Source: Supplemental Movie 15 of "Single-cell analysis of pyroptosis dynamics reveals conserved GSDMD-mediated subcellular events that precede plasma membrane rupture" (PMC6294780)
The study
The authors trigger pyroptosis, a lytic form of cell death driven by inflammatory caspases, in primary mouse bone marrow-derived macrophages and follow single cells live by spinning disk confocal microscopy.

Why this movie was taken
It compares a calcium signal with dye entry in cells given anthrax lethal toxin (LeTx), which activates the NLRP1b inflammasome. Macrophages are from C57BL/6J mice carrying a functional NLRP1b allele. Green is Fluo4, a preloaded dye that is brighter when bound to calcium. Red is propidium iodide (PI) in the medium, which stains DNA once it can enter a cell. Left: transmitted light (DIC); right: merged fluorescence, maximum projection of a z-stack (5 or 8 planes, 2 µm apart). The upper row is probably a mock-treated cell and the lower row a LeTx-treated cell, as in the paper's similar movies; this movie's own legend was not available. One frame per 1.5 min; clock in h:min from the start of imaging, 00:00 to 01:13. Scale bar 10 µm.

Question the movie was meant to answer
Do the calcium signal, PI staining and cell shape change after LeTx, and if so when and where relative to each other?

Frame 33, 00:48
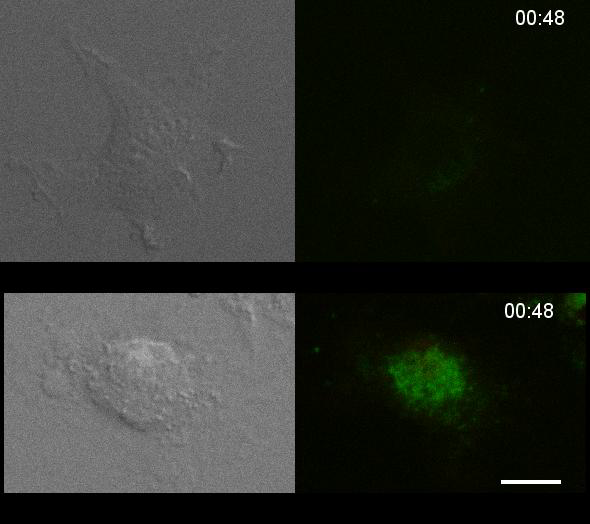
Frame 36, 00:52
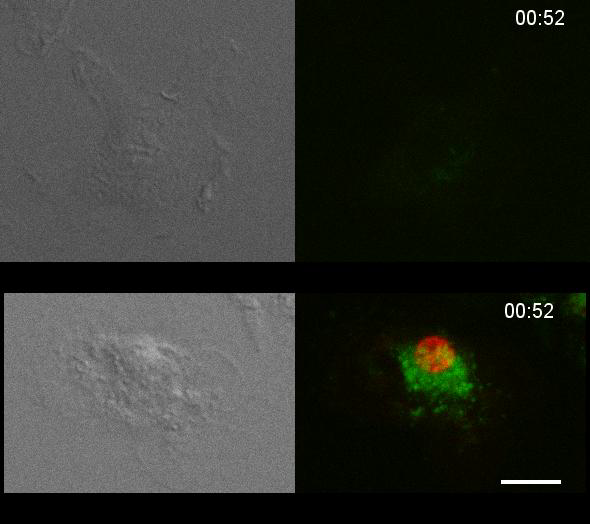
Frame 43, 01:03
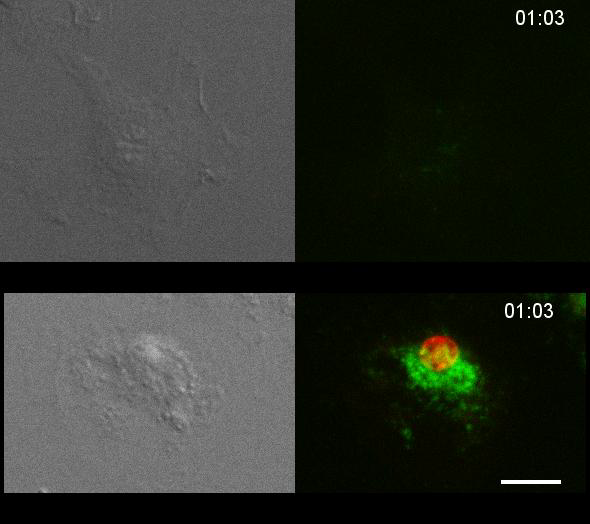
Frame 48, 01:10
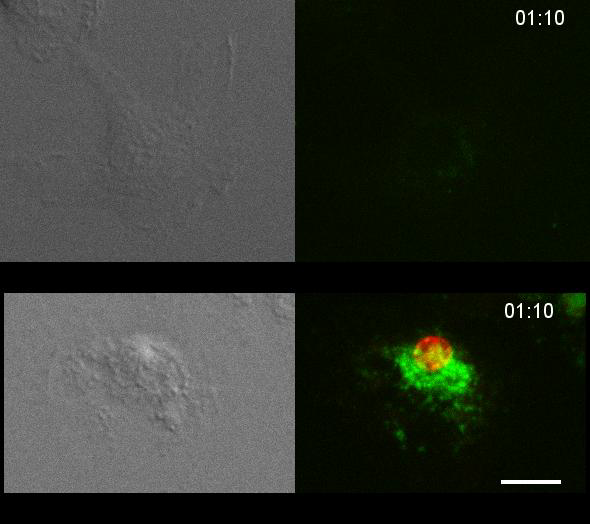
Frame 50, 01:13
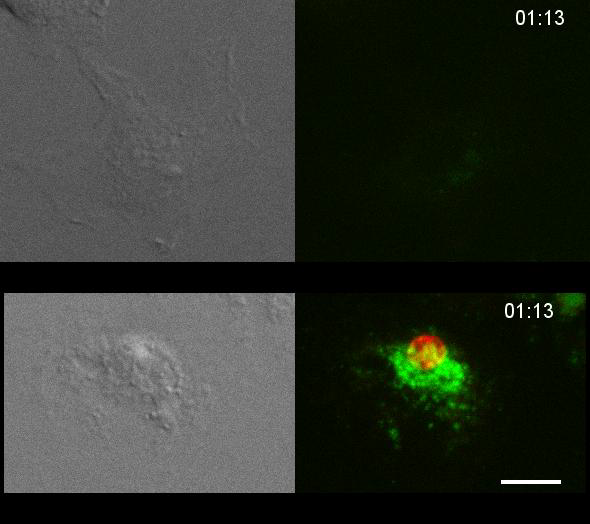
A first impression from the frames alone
Fluo4 held in the dead cell's cytoplasm about doubles over more than 20 min after lysis, while PI is flat. Seen: after soluble Fluo4 is lost at 00:48, a granular mesh remains and brightens until 01:13, long after PI levels off at about 00:57. The upper cell shows no matching rise, so a global gain change is unlikely. Known: loaded Fluo4 can become trapped in organelles and is not a purely cytosolic reporter. Inference: organelle membranes may outlast the plasma membrane and slowly admit medium calcium, which would make the mesh a readout of delayed, stepwise organelle permeabilization. Alternatively, released dye could bind to remnants.

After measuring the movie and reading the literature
Calcium dye keeps brightening in dead macrophages
After one macrophage burst, the calcium-dye signal left in its remains about doubled over 25 minutes; because the dye was still in the bath, the remains may simply have collected more dye, and nothing here shows organelles slowly letting calcium in.

When this LeTx-treated macrophage bursts at 00:46-00:48, diffuse Fluo4 escapes and a granular remnant stays by the nucleus. The cause of what follows was not tested: there is no dye-free bath, EGTA, or calcium-insensitive dye in any movie.

What is seen is clear. With drift removed, the remnant rises from 66 above background at 00:49 to 135 at 01:13, while nuclear PI levels by about 00:54. Whole-corpse signal doubles as well. Of 24 bright sites all rise, 22 by more than 1.3-fold, and only 1 of 22 does so mainly in one step. Slight condensation is possible but too small to explain a doubling. The same direction of change occurs in both other pyroptotic cells examined, 3 of 3 in all, although PI is still rising in the FlaTox cell and the LPS record is short.

The reader's control holds only in part. The mock cell does not brighten above its surroundings, but empty areas of both fields do get greener, starting before lysis. The Methods say that cells called 'preloaded' were imaged in medium containing 2.5 uM Fluo4. A corpse that keeps organelles, esterases and binding sites could therefore go on collecting dye in calcium-rich medium. I put this at about 55%. In Movie 18 an intact, PI-negative GSDMD-/- cell also gains Fluo4 threefold above background, so rupture is not needed for such a rise in that cell.

Some results speak against steady loading. One of two mock cells shows no net gain. The paper's 28 GSDMD-/- cells are mostly flat after normalisation to mock, as are 9 Punicalagin-treated cells. So loading in intact cells is not general, and the corpse must differ, perhaps by easier access and saturating calcium. That is inference.

Slow organelle opening to calcium is less likely, about 10%. ER calcium is already 100 uM-1 mM, far above Fluo4's affinity (established knowledge), and sites rise smoothly. Mitochondrial and lysosomal signals are lost before lysis. Many small unresolved steps cannot be excluded.

The rise itself is already plotted in Fig. 7b,d, Fig. 8d and Supplemental Figs. 8f, 10 and 14a to +8 or +9 min, without comment in the text read. Retained organelles in pyroptotic corpses are also published (PMC10611922). What remains is a longer tail in one cell and a practical caution: with dye in the bath, Fluo4 after PI entry should not be read as calcium alone. Washing out the dye before lysis would decide it.

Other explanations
(1) Slow calcium entry into surviving organelles (about 12%). For: granular remnant; calcium is plentiful outside. Against: ER calcium is 100 uM-1 mM, far above Fluo4's Kd of ~0.35 uM (established knowledge), so ER dye should already be near saturation; simple leaks should saturate dye fast; only 1 of 22 sites is step-like; TMRM and LysoTracker are lost before lysis. Many unresolved small steps per site could still look smooth. (2) Rebinding of the cell's own released dye (about 10%): it leaves by 00:48 and dilutes; cannot be separated from bath dye here. (3) Condensation or settling into focus (about 8%): green is 10% sharper and 9% smaller, but whole-corpse signal doubles and nucleus and PI are stable. (4) Gain drift or PI bleed-through alone (about 3%): mock cell above background does not rise; PI is flat. Remainder: mixtures.

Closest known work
PMC6294780 (source, opened): nearest; plots the same rise to +9 min, unexplained. Left as new: only the tail to about +25 min in one cell, and the link to dye in the bath as an inference. PMC10611922 (opened, passages): organelles and MitoTracker signal remain in pyroptotic corpses after cytosolic dye is lost; no Fluo4 brightening in passages read. PMC7181174 (opened, passages): Mag-Fluo-4 AM trapped in ER and kept after saponin; different dye, permeabilised healthy cells. PMC5682879 (opened, passages): stages of permeability and lysis by Sytox and fluorescent proteins; no Fluo match. PMC13345548 (opened, passages): calcium-calpain-ALIX in membrane damage; no late dye rise in passages read. Seven searches gave no paper on the late rise; the index is open-licence titles and abstracts only.

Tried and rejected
Fixed-mask measurement wobbled with drift; replaced by registration. Gain drift, PI bleed-through and saturation rejected as sole causes. Stepwise granule test: 1 of 22 step-like. Movies 8 and 17 as controls: background sits near display black, and Movie 8's lower panel shifts as the Sytox nucleus appears, so they cannot exclude lamp drift. Top-right neighbour unusable because of drift and field edge. My earlier wording that brightening is 'nearly proportional' everywhere was too strong: mesh pixels correlate at r=0.90, but dim sites gain more. My earlier claim that the GSDMD-/- cell was the telling control was also too strong given Supplemental Fig. 14a.

